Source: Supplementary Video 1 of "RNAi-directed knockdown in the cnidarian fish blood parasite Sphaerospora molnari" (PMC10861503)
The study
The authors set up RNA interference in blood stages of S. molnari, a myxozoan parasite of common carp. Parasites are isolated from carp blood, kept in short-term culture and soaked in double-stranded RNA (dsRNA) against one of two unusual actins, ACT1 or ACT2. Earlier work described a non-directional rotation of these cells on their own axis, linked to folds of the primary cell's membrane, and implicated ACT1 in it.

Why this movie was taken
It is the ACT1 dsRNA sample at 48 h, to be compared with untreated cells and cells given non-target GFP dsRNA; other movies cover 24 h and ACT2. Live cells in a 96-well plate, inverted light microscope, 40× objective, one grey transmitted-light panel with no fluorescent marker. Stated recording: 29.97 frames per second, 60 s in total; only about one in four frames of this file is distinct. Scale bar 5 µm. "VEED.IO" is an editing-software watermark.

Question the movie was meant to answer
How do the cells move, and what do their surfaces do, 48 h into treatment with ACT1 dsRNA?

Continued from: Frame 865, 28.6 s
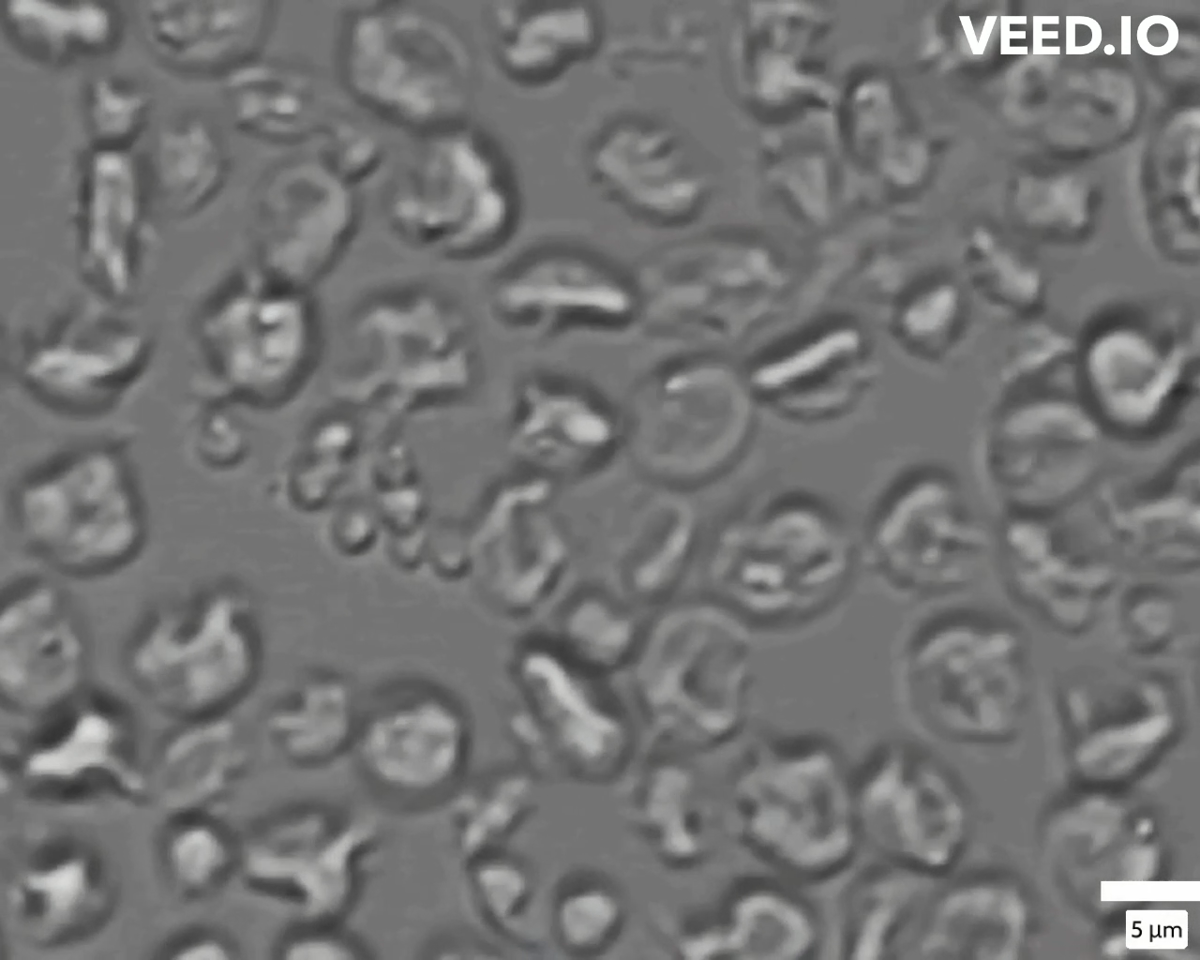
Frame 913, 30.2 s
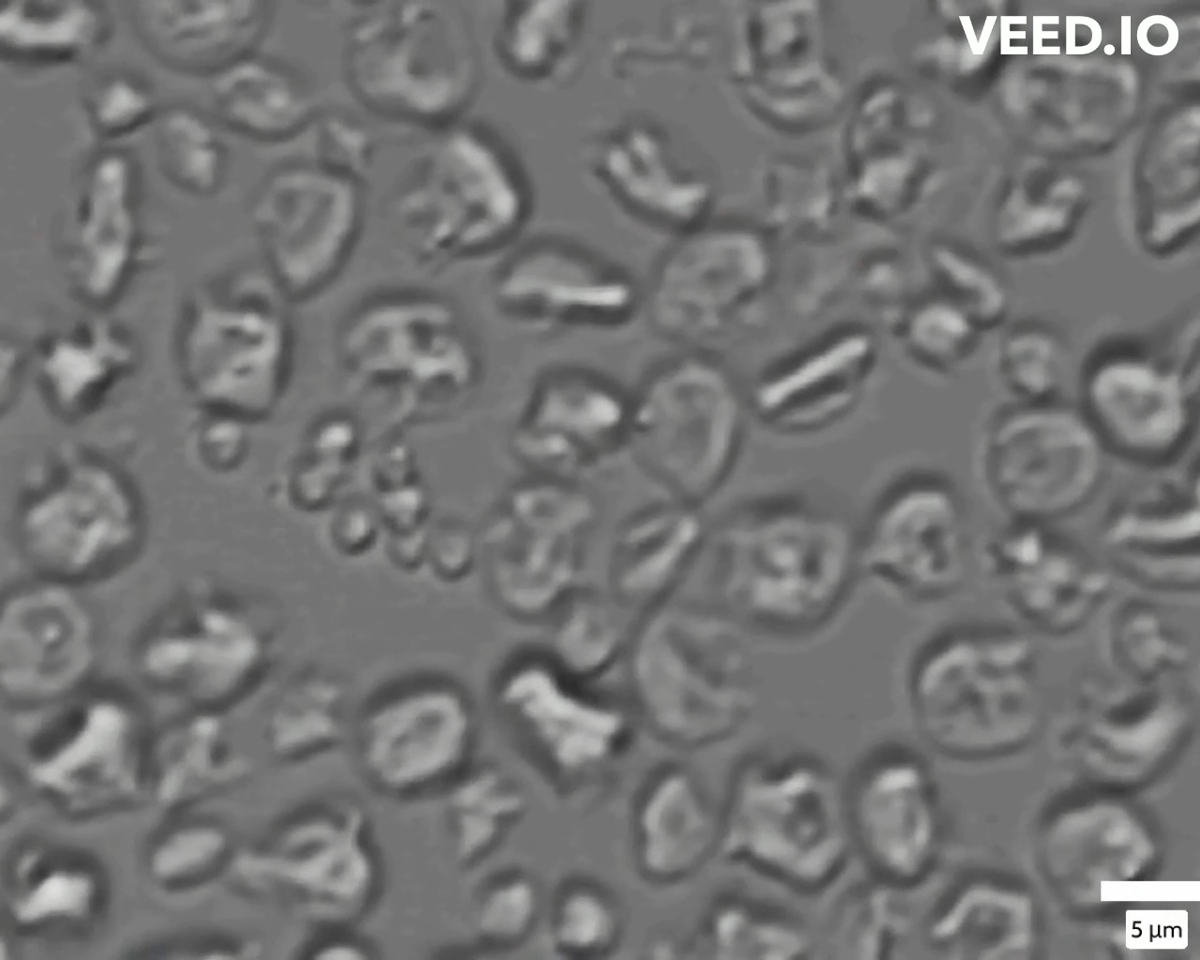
The primary cells can open and close deep surface clefts in under a second, which supports recurrent folding in the broad, thin cell I have been following. It is a nearly filled disc at 28.9 s, gapes into a C shape by 29.4 s, and fills out again by 29.9 s, with its far margin staying put. Folding back of a thin membrane sheet, probably driven by cortical actin, explains this better than the whole cell tipping, though an edge leaving focus could exaggerate the gap.

Above it, a smooth round cell slowly tapers into a teardrop whose tip approaches its narrow neighbour; contact is possible, adhesion unproven. At the left edge, a crescent-shaped cell becomes triangular, then star-like by 30.2 s, while the branched cell below fills out between its horns but keeps its tail.

Two cells near mid-field retain long, straight ridges throughout, so some folds last longer than others. No landmark here adds evidence for rotation.

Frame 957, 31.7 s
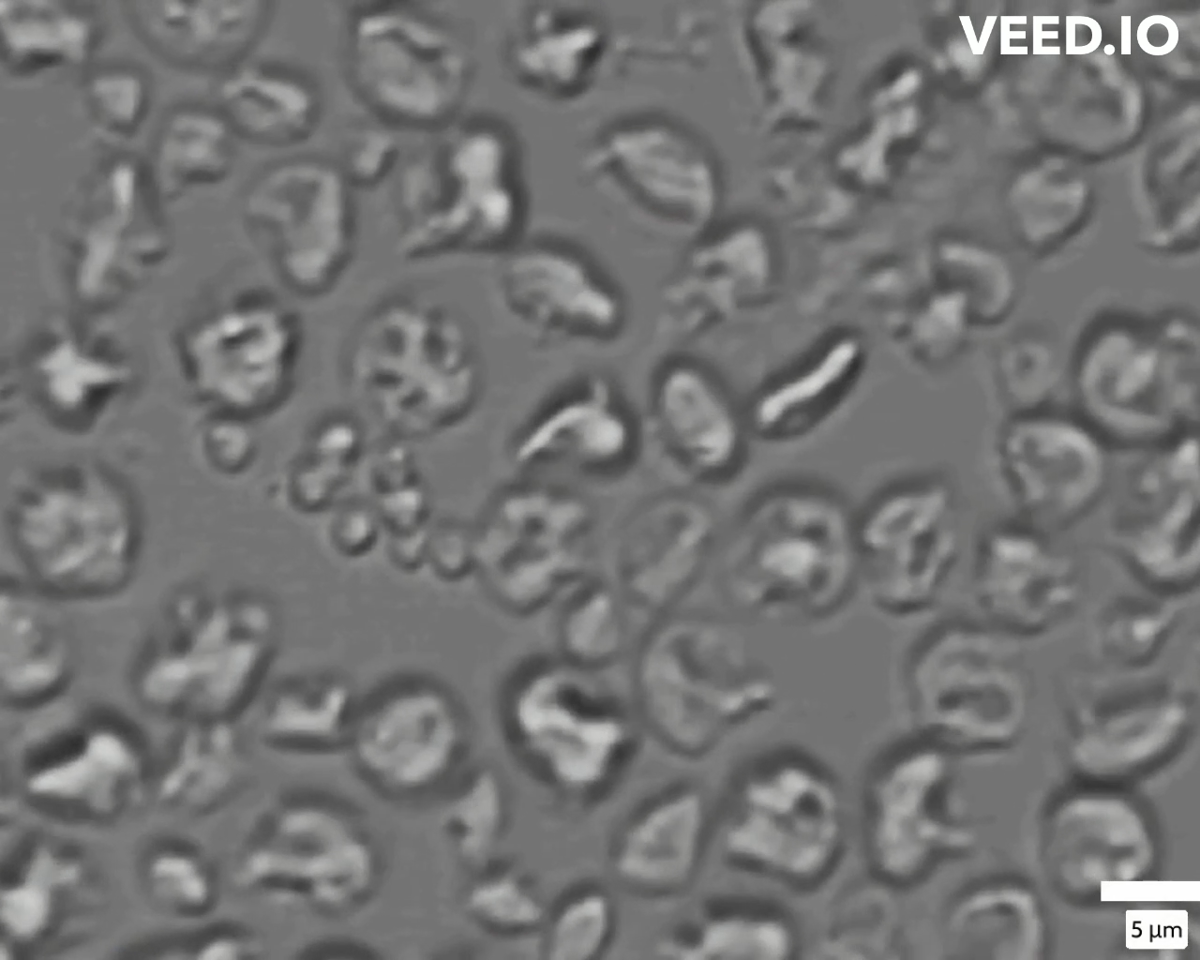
Primary cells can fold up and recompact their whole body in about a second, not just ruffle an edge. The teardrop cell I described arches over by 30.7 s, lies stretched sideways at 30.9 s, then shortens into a smooth, upright oval by 31.7 s. Its tip leaves the narrow neighbour without dragging it, so any contact was not firm adhesion. Bending followed by shortening suggests cortical contraction, probably actin-based; the swing of its long axis alone is weak evidence for rotation, although tilting could contribute.

Retraction also works elsewhere: the branched cell near the left edge shortens its tail from 30.7 s and is rounded, with an internal ridge, by 31.7 s. Meanwhile, the broad, thin cell opens its cleft again and extends a pointed lip, another round of folding.

Of the two straight ridges I called longer-lasting, one disappears by 30.7 s; the other cell narrows to a curved rod, by folding or turning edge-on.

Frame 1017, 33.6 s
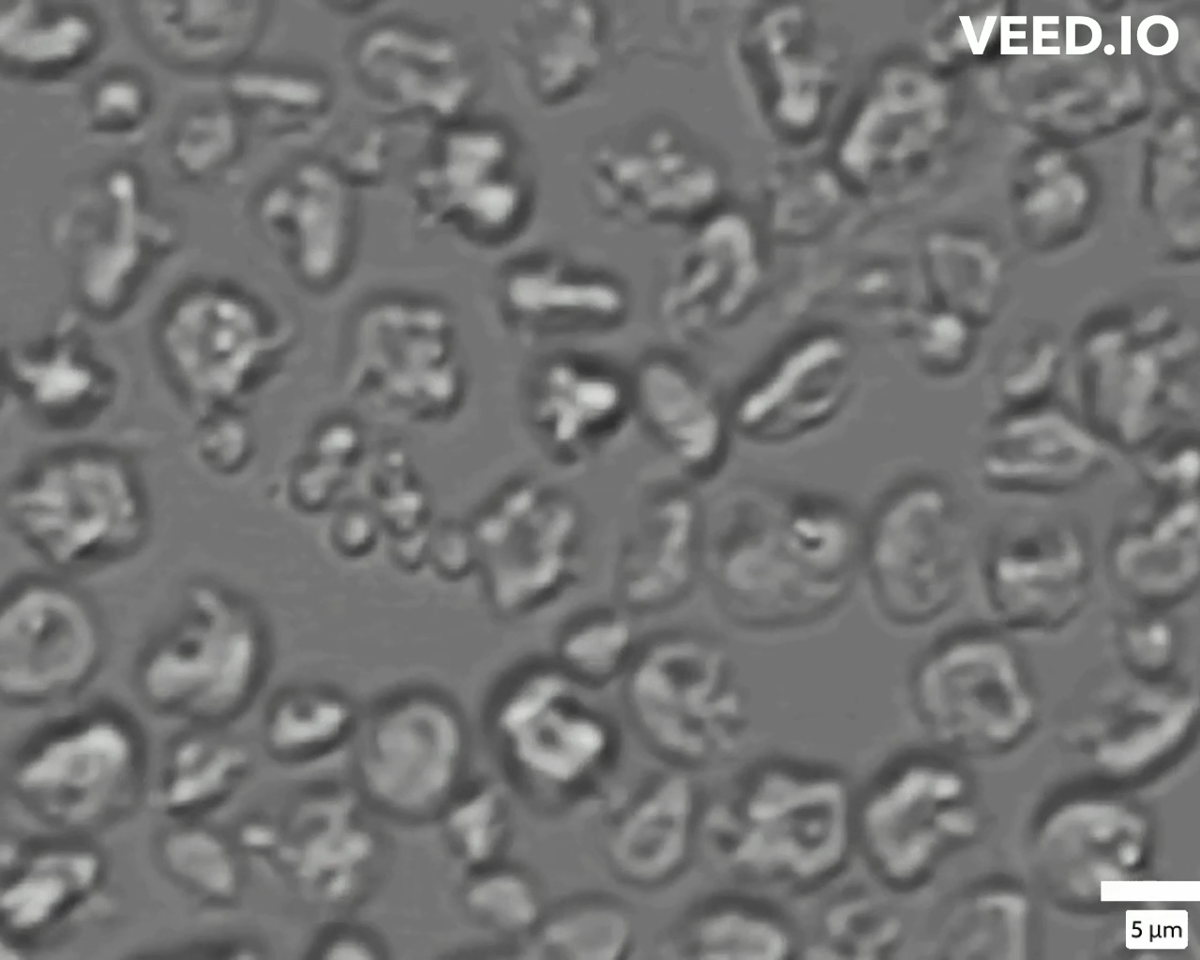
The primary cells also spread from one side, a slower deformation than the sub-second folding. In the large rounded cell near mid-field, one flank advances from 32.3 s until the cell is broad and faint, while the opposite margin and a dense granule near the top hardly shift. That fixed landmark favours an unfolding or flattening cortex over axial turning, and the dimming centre suggests cytoplasm redistributing as the cell thins, though focus could contribute.

Nearby, the curved rod opens from about 33.0 s into an oval, with a thin sheet appearing along one side; it was therefore probably folded or edge-on, not a permanently narrow cell. The hooked cell above retracts its long arm by 32.6 s and forms several short horns, as if cortical actin had shifted from one protrusion to many. The broad, thin cell likewise replaces its pointed lip with small folds along the cleft. Motility shows no clear decline, and these cells add no evidence for rotation.

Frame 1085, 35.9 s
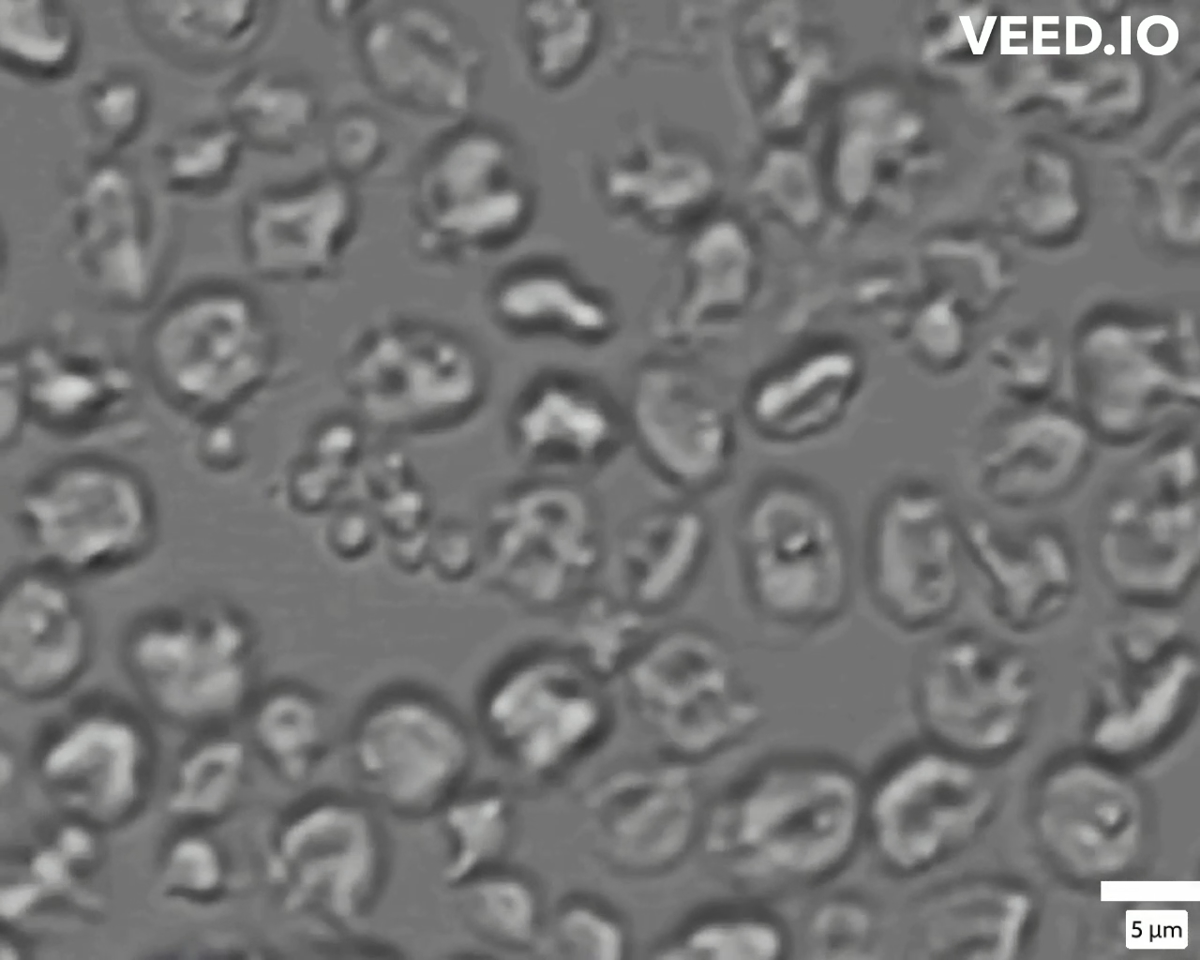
Primary cells can retract a spread flank about as readily as they extend it. In the large rounded cell near mid-field, the thin flank that had advanced earlier draws back from 34.0 s, and by about 35.1 s the cell is a compact, upright oval, brighter below its dense granule. Its long axis swings from oblique to upright, but the granule hardly moves and ends near the cell's middle instead of travelling with the end it occupied. That favours cortical contraction, probably actin-based, gathering the cytoplasm back in, over rigid axial turning, although some tilt is possible.

The ridged cell two places further along collapses into a notched, jagged form and is forked by 35.9 s. Above mid-field, the smooth oval cell crumples and re-expands repeatedly within 2 s. Such repetition is general: in most parasites the surface pattern partly returns about once a second (0.9-1.1 per second in the middle half of cells), with neighbours out of step. A rhythm generated within each cell's cortex fits this better than a shared vibration, and its period is close to the 0.5-1 s fold lifetime reported in untreated parasites (PMC5159882). The round bodies stay inert. Vigorous folding thus persists after ACT1 dsRNA, without new support for rotation here.

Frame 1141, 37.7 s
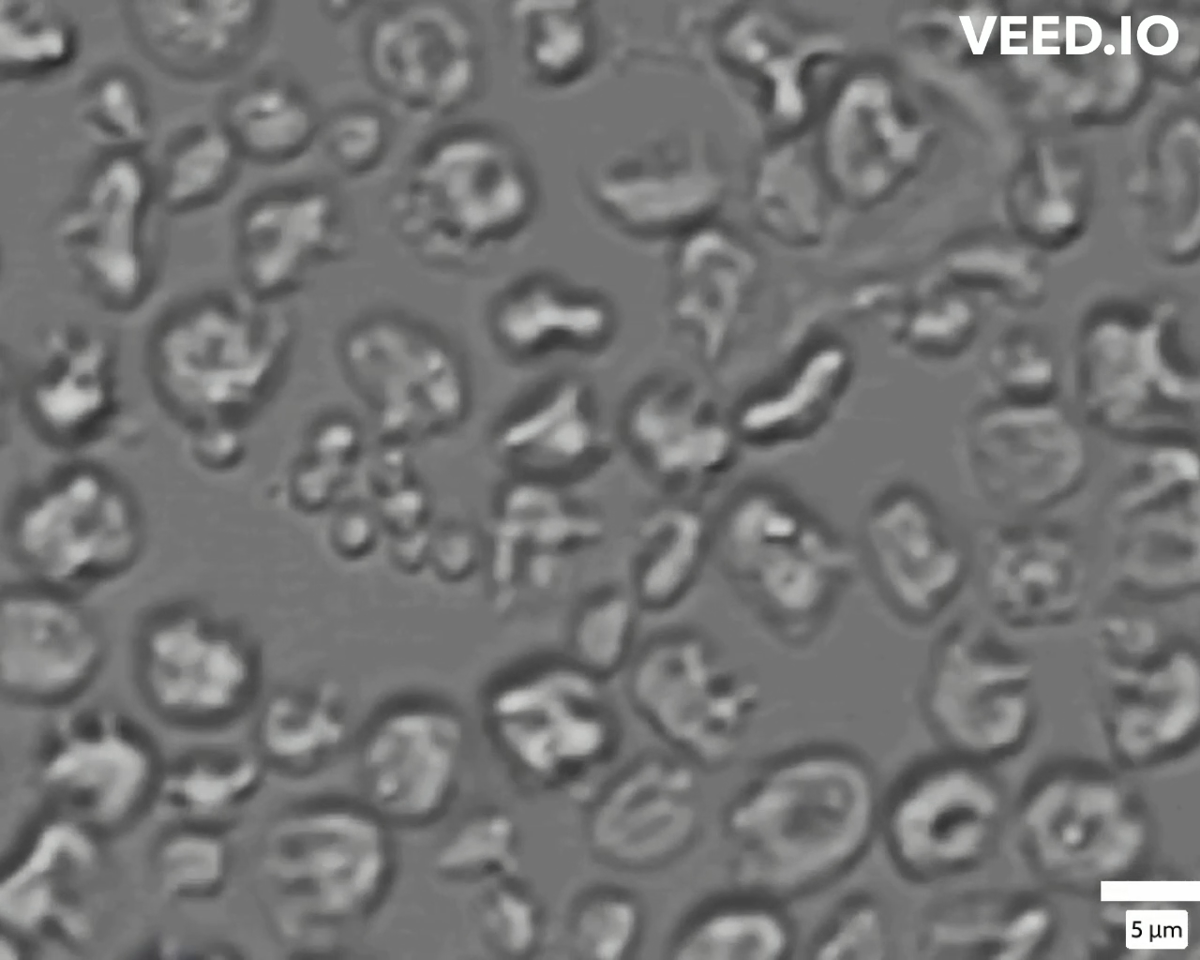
Primary cells show that folding and rocking can occur in the same parasite. In the large granule-bearing cell near mid-field, the upright oval tips oblique again from 36.5 s: the granule drifts up and to one side while a pale inner body, probably a secondary cell, shifts the opposite way. Together they suggest a small counterclockwise turn, perhaps 20-30°, so this cell may rock as well as contract. From 37.5 s it also pushes a pointed fold from one flank, so deformation could account for part of the shift.

Collapse can be much faster than spreading. The smooth oval cell nearby stays broad, apart from marginal ruffling, until 37.1 s, then is compact and lobed by 37.5 s, as expected if its cortex contracts abruptly, though tipping could add. Conversely, a small spiky parasite resorbs its points by about 36.5 s and smooths into an oval, and the forked cell becomes a frilled disc. Projections are therefore still being dismantled as readily as built, with no sign of arrest in ACT1 dsRNA.

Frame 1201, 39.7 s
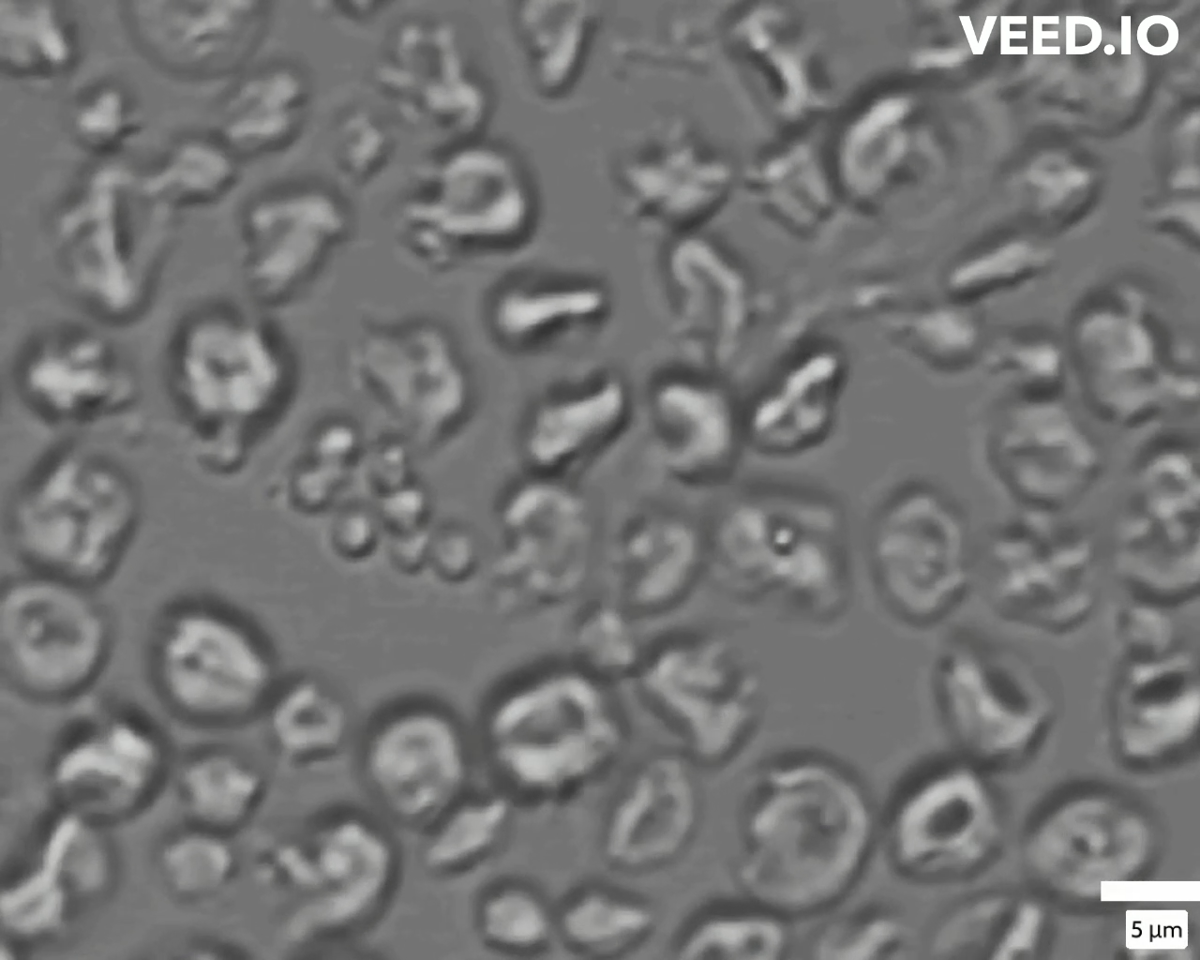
The primary cells appear to turn fingers back into sheets, suggesting that many projections are folds of continuous membrane rather than separate outgrowths. Beside the inert round bodies, a parasite with comb-like ridges keeps them until 38.4 s, becomes a broad cell with pit-like gaps by 38.7-39.1 s, then evens into a faint oval. Its forked neighbour likewise fills in between its arms to form a fan by 39.1 s. Relaxing cortical actin probably lets these folds spread, though a focus change could blur some ridges.

Other cells contract: a ridged parasite collapses into a smooth rod by 38.1 s, then reopens as a notched crescent by 39.1 s, while a boat-shaped cell near the upper edge becomes star-like by 39.7 s.

The large granule-bearing cell widens into a near-rectangle while its granule barely moves sideways. The granule's bright-to-dark-centred change suggests a shift in depth, so tipping is possible, but the small turn I proposed earlier does not continue.

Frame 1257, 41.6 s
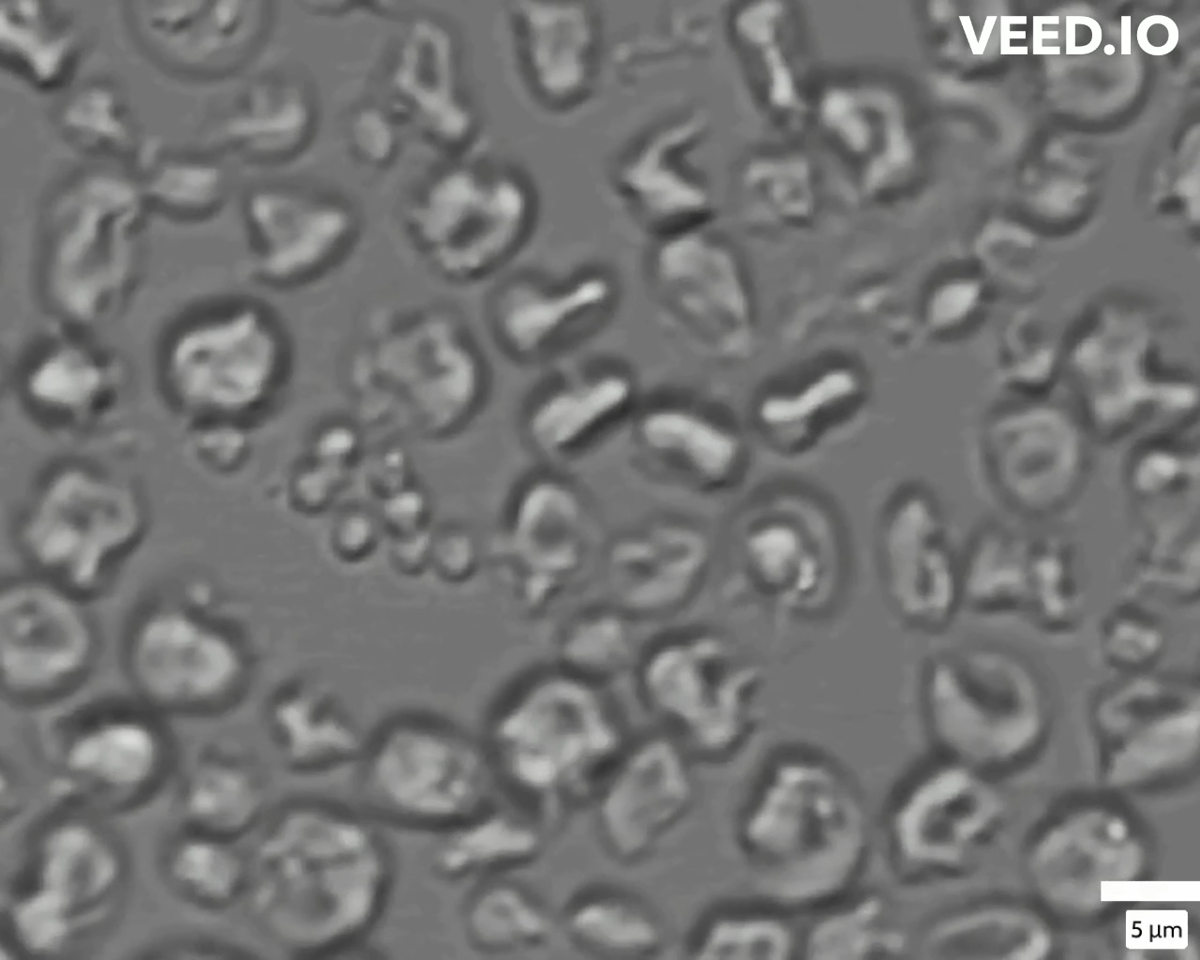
Primary cells can repeatedly form a projection at the same site, which suggests a locally recurring fold rather than random ruffling. A crescent-marked cell toward the right points a horn at its upper neighbour at 40.4 s, loses it by 40.7 s, sends out a longer one at 41.3 s and is smooth-edged again by 41.6 s. Cortical actin assembly and contraction probably drive this, although a thin sheet swinging edge-on could look similar.

In the large granule-bearing cell, the near-rectangle contracts into a disc around a compact inner body, probably a secondary cell. Its granule drifts steadily down that body's flank by about 2 µm and resolves into several bright points, so it may be a cluster. The inner body hardly moves, which favours internal displacement or tipping over clear axial rotation.

Sheets still fold both ways: the hooked cell above broadens into an oval by 41.3 s, while a ridged neighbour narrows to a dumbbell-like rod.

